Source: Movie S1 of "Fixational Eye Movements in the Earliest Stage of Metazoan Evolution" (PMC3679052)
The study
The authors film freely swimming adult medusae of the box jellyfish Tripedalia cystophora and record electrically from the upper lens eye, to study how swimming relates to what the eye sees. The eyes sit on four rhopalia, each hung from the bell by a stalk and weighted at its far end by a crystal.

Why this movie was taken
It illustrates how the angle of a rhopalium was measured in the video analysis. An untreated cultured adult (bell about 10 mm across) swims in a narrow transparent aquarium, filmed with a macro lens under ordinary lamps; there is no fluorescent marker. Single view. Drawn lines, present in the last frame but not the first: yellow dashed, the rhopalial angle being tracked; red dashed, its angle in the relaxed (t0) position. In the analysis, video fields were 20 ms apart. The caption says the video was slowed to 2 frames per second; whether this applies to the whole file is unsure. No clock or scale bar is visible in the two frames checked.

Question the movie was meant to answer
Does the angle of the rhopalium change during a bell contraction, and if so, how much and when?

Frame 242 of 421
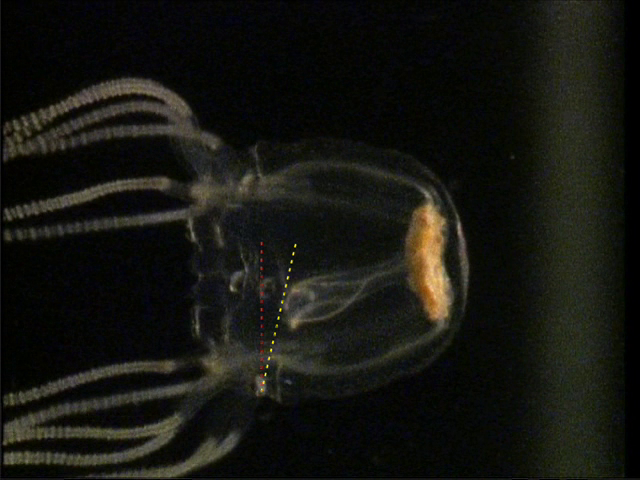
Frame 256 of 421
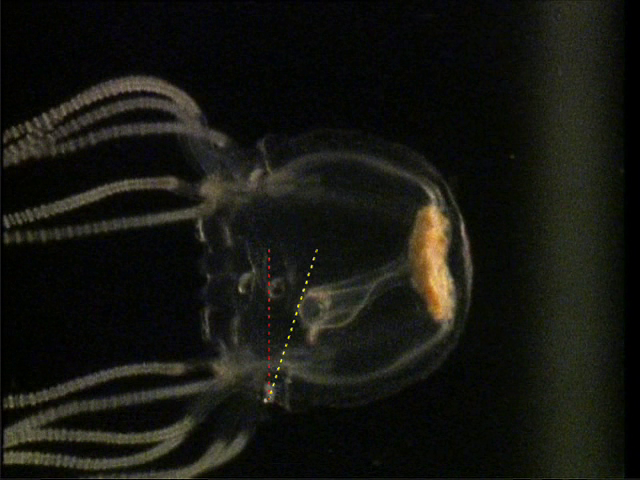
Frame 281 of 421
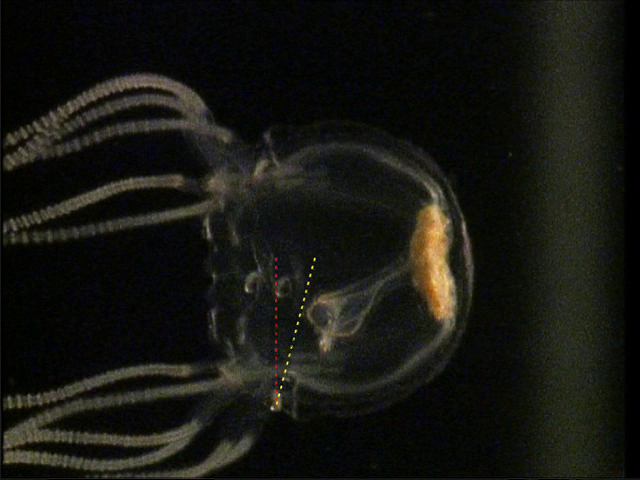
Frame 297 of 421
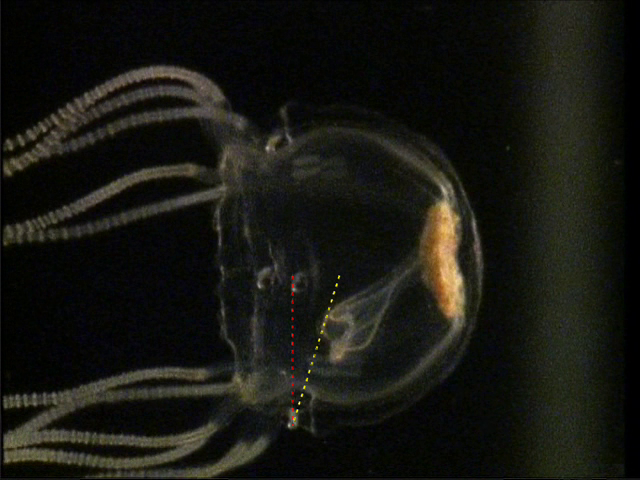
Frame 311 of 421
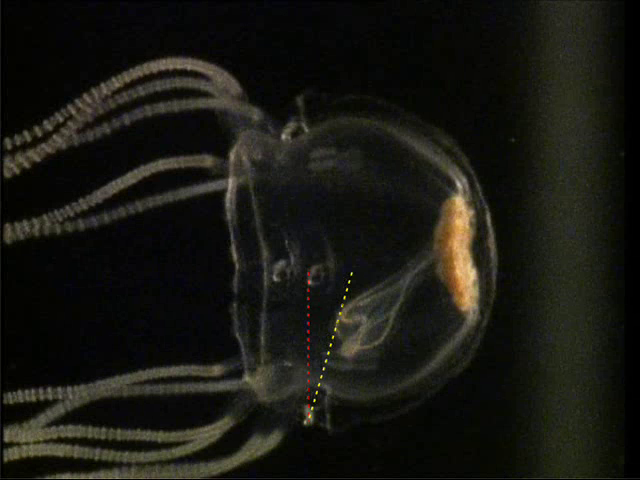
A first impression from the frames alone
Rhopalial lean lags the stroke: it peaks in refilling and differs at equal bell width. Seen: the drawn lean is about 12-15° at maximum narrowing. It reaches 17-18° as the bell reopens and is still near 16° when bell width is restored, although the same width carried almost no lean before the stroke. The rhopalium's own outline gives smaller angles (peak about 12°) with the same late peak. Inference: the crystal-weighted rhopalium is not rigidly tied to wall narrowing. It behaves like an overdamped hanging body or a slowly recoiling stalk, so the upper lens eye is tilted most in recovery and steadies only in the glide. The useful time for upward vision may then be late between strokes. This is one stroke and one rhopalium.

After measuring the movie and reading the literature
Jellyfish eye-stalk tilts most as bell refills
In the one swim stroke filmed, one of the box jellyfish's eye-bearing organs (1 of the 2 seen from the side) tilts most about a tenth of a second after the bell is narrowest and settles after the bell has reopened; the source paper's own graphs already show such late tilts in some strokes.

A box jellyfish's eyes sit on rhopalia that hang from the bell on stalks. The first reader noticed that, in this stroke, the lower rhopalium leans most while the bell refills. No test of the cause could be run, and the only internal replicate did not settle whether the effect is general: the evidence is one stroke, one animal and one of two side-view rhopalia.

For that rhopalium the observation holds. The movie is one stroke of 24 fields shown twice, first clean and then with lines, fields 20 ms apart. The bell is narrowest at 160 ms. The drawn line leans 15 degrees then, 17.7 at 240 ms, and still 16-17 when width is restored, with about 1.7 degrees of tracing noise. In the clean pass the rhopalium's own image leans 8.7 degrees at the narrowest point, 14.0 at 280 ms, 9.6 when width is back and 2.6 at the end. Test rotations were recovered within a degree. Allowing for errors in width and angle, lean at equal width is 7.2 degrees greater in refilling (95% 5.3-9.2), and 5.7 after removing body pitch; the drawn line's own peak time is less certain.

The explanation is partly supported. An angle fixed by bell width is excluded here, and a decay near 100 ms at full width fits damped passive motion. Against slow recoil alone, the lean rises a second time when the bell widens fastest, and a wall-speed model fits better. Refilling water or local wall motion may push the organ again; this is inference from 24 points. The upper rhopalium shows no clear loop, but its interval (-4.1 to 7.0 degrees) cannot exclude one. Forward speed peaks well before the lean. When the eye sees best is untested.

The paper already plots this kind of timing. In Figure 3 the largest angle comes 80-120 ms after minimum diameter in two of three strokes, while the vertical one peaks near the minimum and reverses. Figure 4 shows four further varied strokes. The text notes varied patterns and smaller swings during gliding, but does not name a lag. The other figures and Table 1 do not address it. So late tilt is visible in the published data and is not a rule. No other paper that I opened describes it, and searches found none closer.

One mismatch remains: the drawn angle changes at most 10.6 degrees in 80 ms, below the paper's horizontal mean of 19. Tracing all rhopalia over many strokes would show whether the lag repeats.

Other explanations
1. A second push during refilling, from water flow or niche-wall rotation (about 0.35 as main cause). For: second rise coincides with fastest widening; best fit uses wall speed. Against: the organ is still tilted after widening stops. Untested: niche-line angle was too noisy, with a particle passing at fields 11-13.
2. Inertia or drag from forward swimming. For: the lean has the sign expected if the weighted end trails. Against: speed relative to the tank bar peaks at fields 5-8 and is about half that at peak lean. The upper organ should trail alike; it shows 7-15 deg less lean change than the lower at fields 12-15, but its trace is noisy.
3. Whole-body pitch. Against: drift is about 4.5 deg one way and the loop survives its subtraction.
4. Tracing error or projection. Against tracing: unlined-image registration gives the late peak. Roll out of the view plane is not excluded; the middle rhopalia shift aspect during the stroke.
5. Duplicated or spliced fields. Against: the two passes match field for field.

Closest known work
PMC3679052 (source, opened in full): nearest. Same species, method and quantity; plots angle and bell diameter against time, with late extremes in two of three Figure 3 traces. Left over: it does not state the lag or the angle-width loop, nor compare two rhopalia in one stroke.
PMC3604586 (opened at passages): the rhopalium hangs on a flexible stalk weighted by a crystal and keeps its orientation to gravity; no swing dynamics in the matched passages.
PMC4812875 (opened at passages): vision in Copula sivickisi; only reference-list matches.
PMC4047050 (opened by keyword): no match.
PMC3206948 (not opened; abstract opening seen): swim pacemakers; rhopalial angle not mentioned there.
Searches on pendular swing, gaze stabilisation, fixational movement and obstacle avoidance gave nothing closer.

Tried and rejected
Principal-axis angle of the thresholded rhopalium: late peak too, but unstable at fields 8-13; replaced by rotational registration. Niche-line angle: noisy, contaminated by the flank and a passing particle. Rigid width and width-plus-rate models: fail. First automatic yellow-line fit caught the orange tissue in several early fields; redone. Upper rhopalium as a replicate: principal-axis and registration traces disagree in detail, and dropping fields 8-11 still leaves the loop undecided at 1.0 deg (-4.5 to 6.6). Decay of the drawn line (220-245 ms) is inflated by its non-zero end value and disagrees with the outline's 96-104 ms.

